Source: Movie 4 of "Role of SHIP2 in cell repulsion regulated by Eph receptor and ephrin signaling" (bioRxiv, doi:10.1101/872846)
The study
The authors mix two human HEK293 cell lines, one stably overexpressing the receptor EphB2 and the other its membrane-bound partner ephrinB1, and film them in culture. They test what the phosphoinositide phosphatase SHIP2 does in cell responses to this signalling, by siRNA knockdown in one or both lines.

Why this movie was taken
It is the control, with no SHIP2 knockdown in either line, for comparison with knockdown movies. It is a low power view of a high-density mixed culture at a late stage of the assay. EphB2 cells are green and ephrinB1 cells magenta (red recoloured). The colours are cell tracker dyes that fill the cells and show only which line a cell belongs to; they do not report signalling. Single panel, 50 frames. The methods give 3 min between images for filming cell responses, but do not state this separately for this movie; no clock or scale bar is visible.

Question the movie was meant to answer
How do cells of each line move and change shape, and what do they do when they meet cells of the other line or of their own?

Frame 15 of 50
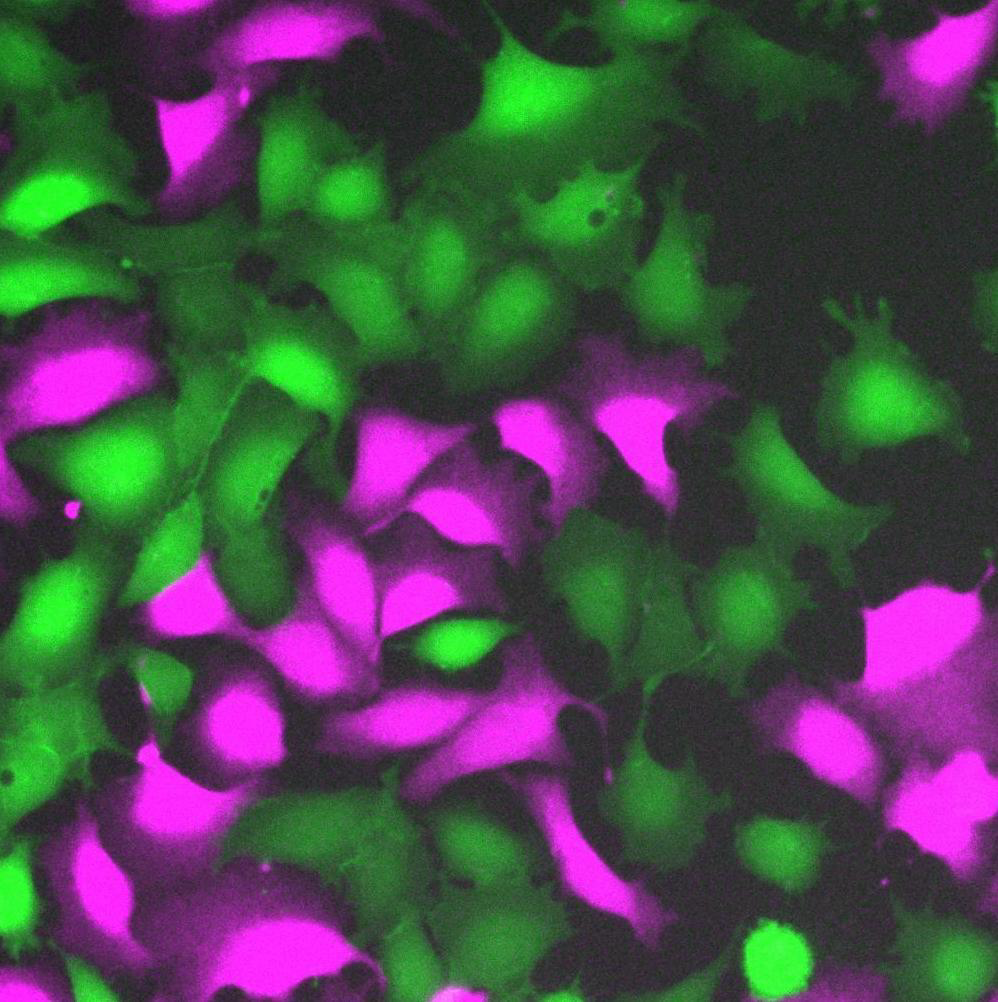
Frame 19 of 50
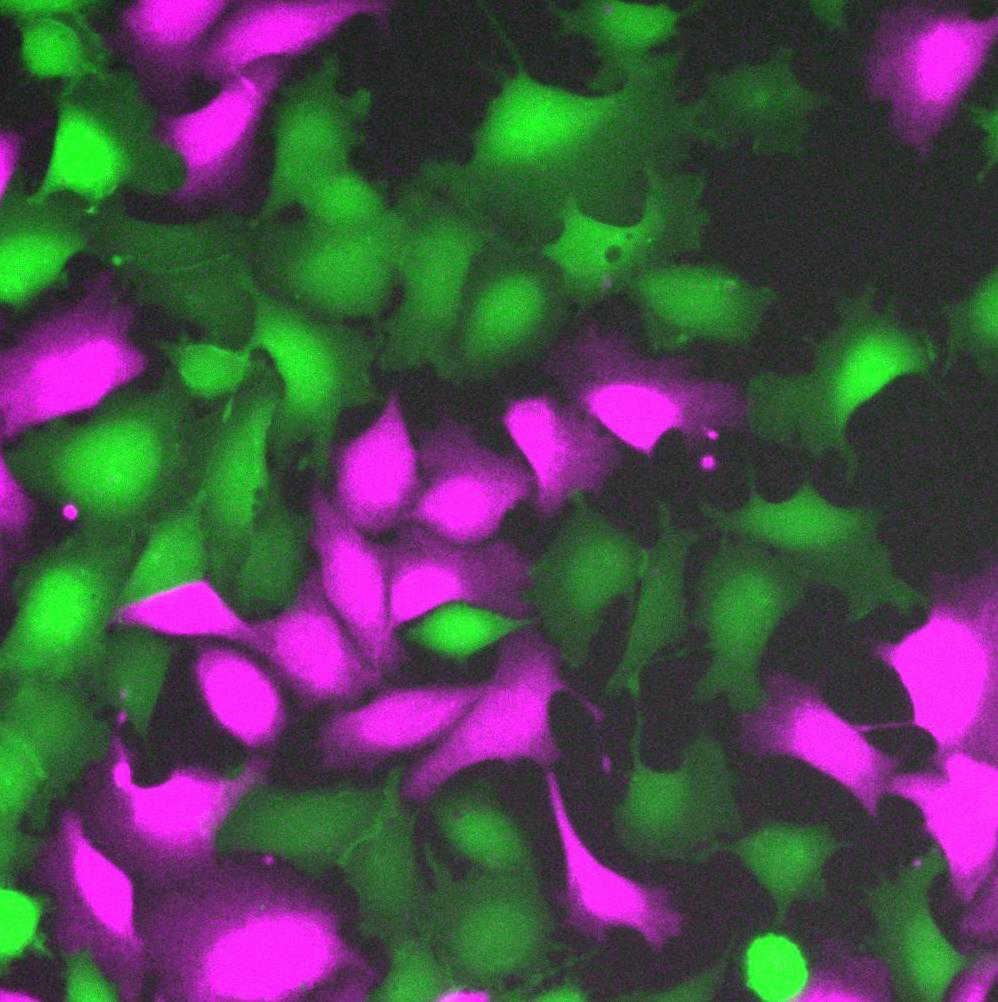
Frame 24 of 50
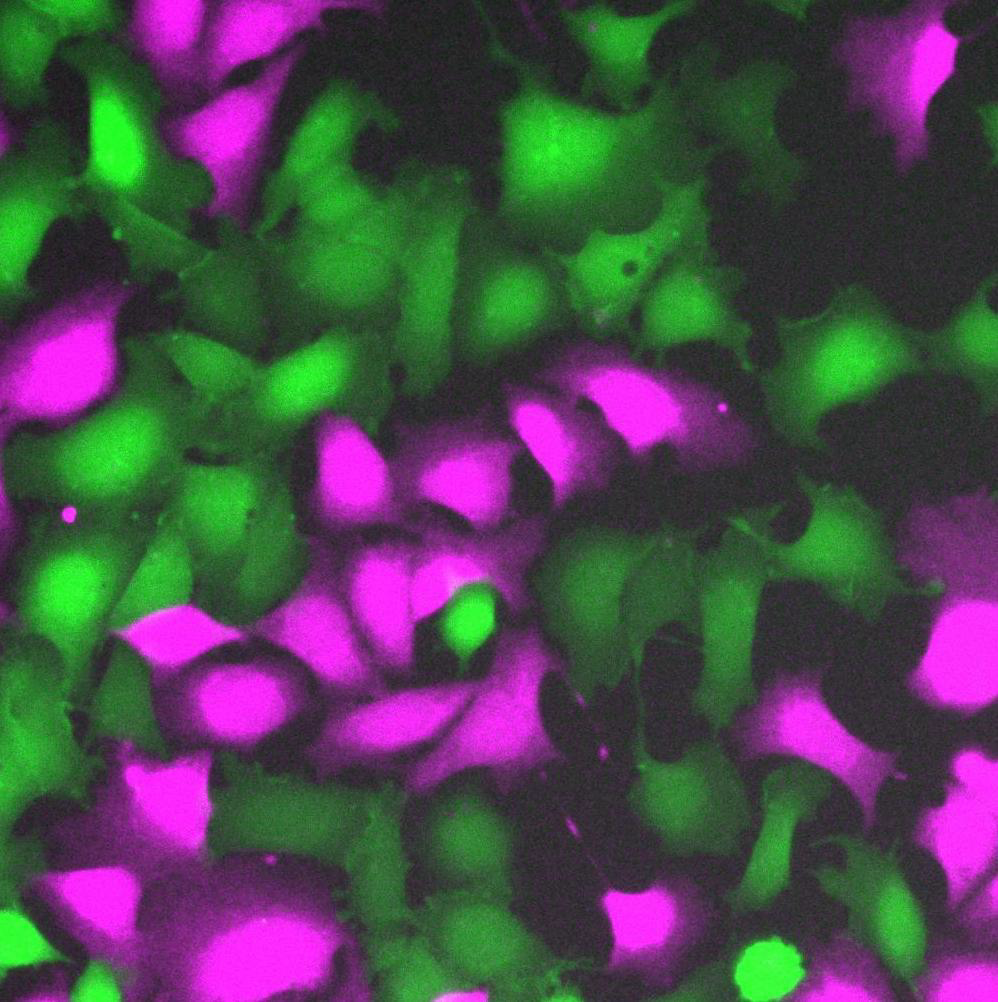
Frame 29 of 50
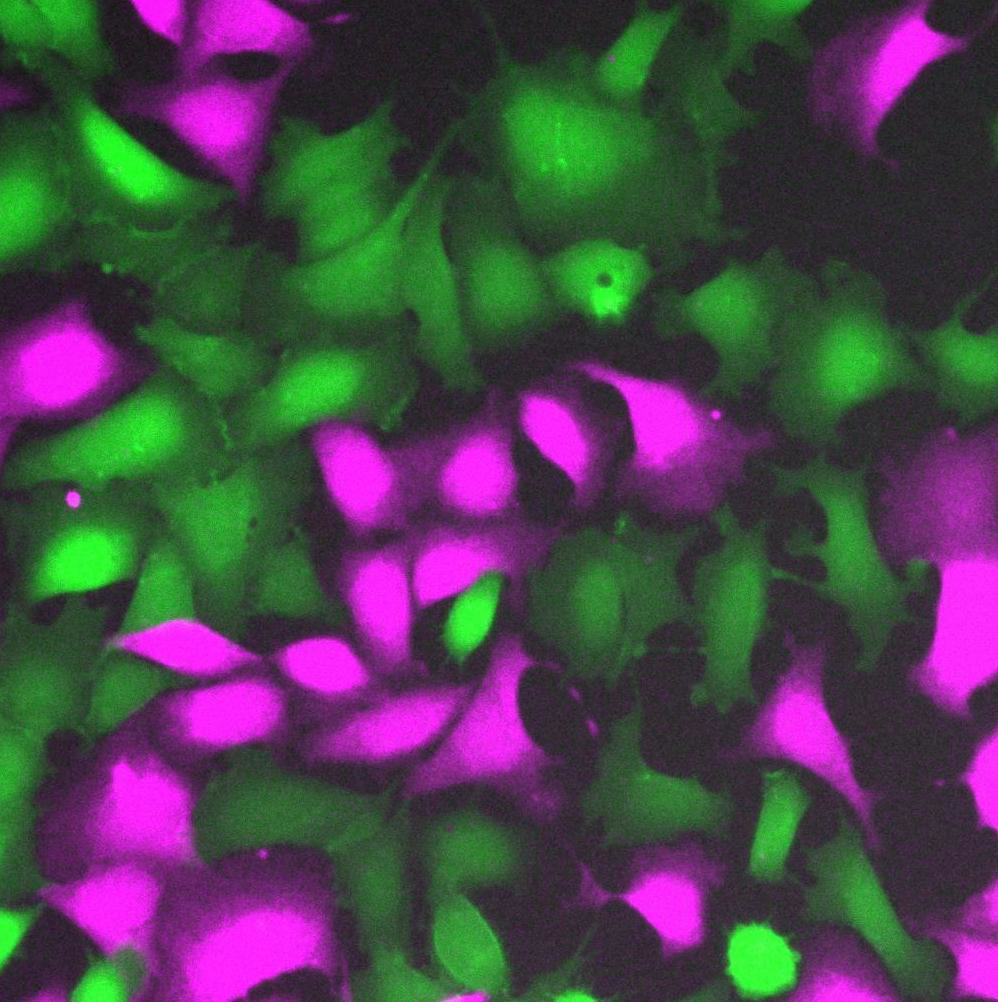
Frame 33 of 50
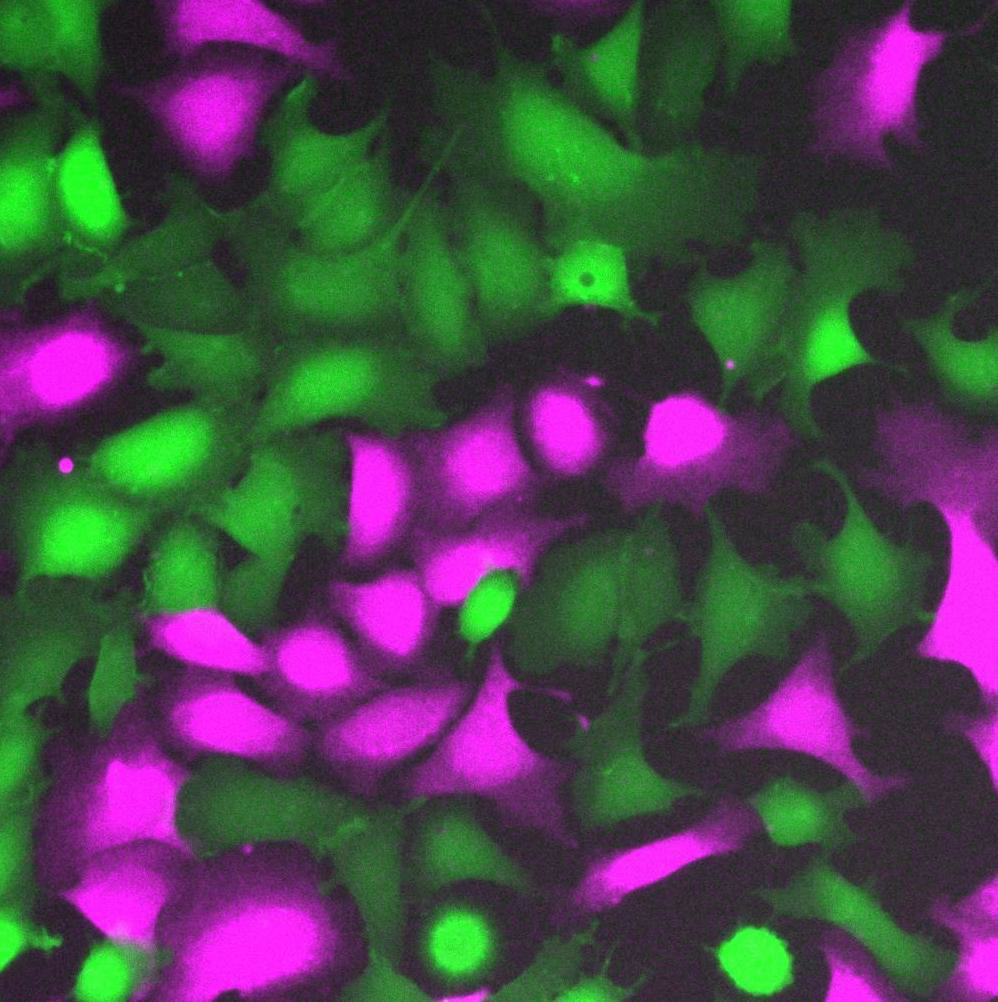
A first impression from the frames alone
A very long EphB2 rounding ends in respreading as one cell. Seen: this cell is spherical from about frame 14 to 36, puts out protrusions by frame 38 and is a single spread cell at frame 50, whereas a sphere nearby rounds at about frame 32 and divides by frame 44. If 3 min per frame applies, the first rounding lasts over an hour. Inference: either mitotic arrest with slippage or failed cytokinesis, or a contraction state held far longer than the retract-and-respread cycles elsewhere. The movie cannot choose, because the dye does not show chromatin. It matters because rounded cells can be miscounted as repulsion responses or as mitoses.

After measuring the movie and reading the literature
One cell stays round beside a repelling neighbour
One receptor-bearing cell balled up while a ligand-bearing neighbour lay beside it, stayed round for about 20 frames with no division seen, and spread again as one cell within about three frames of the neighbour moving off; whether the neighbour caused this is untested.

What could not be shown comes first. There is no chromatin label, contractility reporter or EphB2-only movie, so neither mitotic slippage nor a spontaneous contraction can be excluded, and the one timing test run, a circular shift of contact against footprint, was not significant (rank 13 of 50).

The observation itself is real in the one cell named. An EphB2 cell near the bottom of the control movie rounds up, stays round and spreads again as one cell. Tracking is continuous through 50 frames. Its footprint falls from about 8,700 px to about 4,000, stays low from about frame 15 to 33 and recovers to about 7,750. No furrow appears in the frames viewed. Respreading starts at frame 34.

The first reader missed a neighbour. An ephrinB1 cell at the lower image edge is alongside before the fast shrinkage, stays through the round phase and moves off at frames 31-33; spreading starts one to three frames later. The outline is rougher on average (0.70 px) than in 3 of 3 cells that divided (0.37, 0.29, 0.27), though single frames overlap (divisions). I infer a prolonged contact-linked collapse, at about 55%.

Other cells give mixed support. Of three round EphB2 cells whose ephrinB1 neighbour was seen to leave, two respread (this one; a Movie 7 cell whose rounding was not seen) and one stayed round (Movie 7). Two Movie 7 cells are compact without measured contact. In Movie 4, two further compact cells sit beside ephrinB1 cells, but contact does not predict their shape over time (rho -0.11 and -0.09). Length does not exclude mitosis: one ephrinB1-siSHIP2 cell was round at least 26 frames and then divided. A smooth outline does not prove mitosis either: the Movie 7 sphere was smooth and did not divide in view.

The source paper counts collapses in this movie, but the text and figures examined show local collapse, not a long sphere. The nearest paper opened, Taylor 2017 with the same lines, gives a mean heterotypic EphB2 contact of 25 min and collapse after 84% of collisions. Rounding after Eph activation is known for EphA2 through RhoA and myosin. What remains is one long, complete example of a known response.

The deciding test is to label chromatin and score many rounded EphB2 cells, with and without ephrinB1 neighbours, for division or respreading after release.

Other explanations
(a) Mitotic arrest with slippage, or failed cytokinesis: about 20%. For: near-spherical, no division, respread as one; and 1 of 3 dividers (magenta, siSHIP2, Movie 7) was round at least 26 frames, so length cannot exclude it. Against: rougher median outline than 3 of 3 dividers, no furrow seen, release timing. No chromatin marker. (b) Spontaneous or stress contraction, neighbour coincidental: about 20%. For: the cell was already bright and compact at frame 1; two Movie 7 EphB2 cells have compact frames with no measured ephrinB1 contact; shift test not significant. Against: onset and release both follow the neighbour in this cell. (c) Mechanical crowding alone: about 4%; open space lies nearby. (d) Cell swap, hidden division out of frame, display artefact: about 1%; continuous track.

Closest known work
Nearest opened: PMC5550979 (Taylor 2017, passages): same HEK293 lines; mean EphB2 heterotypic contact 25 min, collapse after 84% of collisions. Same contact-collapse response. Left as new: 1 cell with about 25-27 frames of adjacency (about 75-80 min if 3 min/frame) and whole-cell rounding until release; a mean does not exclude such long cases there. PMC6546932 (passages): rapid, transient local collapse. PMC5739775 (passages): soluble ephrin-A1 gives EphA2 cells transient rounding, retraction and lower adhesion through RhoA and myosin. PMC5836524 (opened, keyword 'round' gave nothing useful). PMC3046958 (abstract only): EphB/ephrinB contact-induced detachment. From memory, not found by search: ephrin-A5 causing rounding, blebbing and de-adhesion of EphA3-expressing 293T cells (Lawrenson 2002); a lead, potentially very close.

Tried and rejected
Duration as a test for mitosis: rejected (magenta divider round at least 26 frames). Dye mass as a test for division: body saturated. Circular-shift test: not significant (13 of 50). Survey of bright EphB2 tracks: pooled contact-compactness rho -0.40 in Movie 4, but also -0.27 in Movie 7 and -0.28 in Movie 5; cell-frames are not independent and ephrinB1 neighbours mask the skirt measured. In Movie 4, 3 of 3 long-compact non-dividing tracks had ephrinB1 alongside, but within the other two tracks contact did not predict compactness (rho -0.11 central, -0.09 lower-left; only this cell gave -0.60), and the lower-left cell stays round while a gap is visible on one side. Movie 7 bottom sphere: smooth (0.33) yet no division seen, so smooth does not prove mitosis; lower-left Movie 4 cell is intermediate (0.46, edge 7.0 px). Movie 5 track with rho -0.82: two or more overlapping cells, dropped. Ring measure merged masks in the mitotic control, frames 37-42.

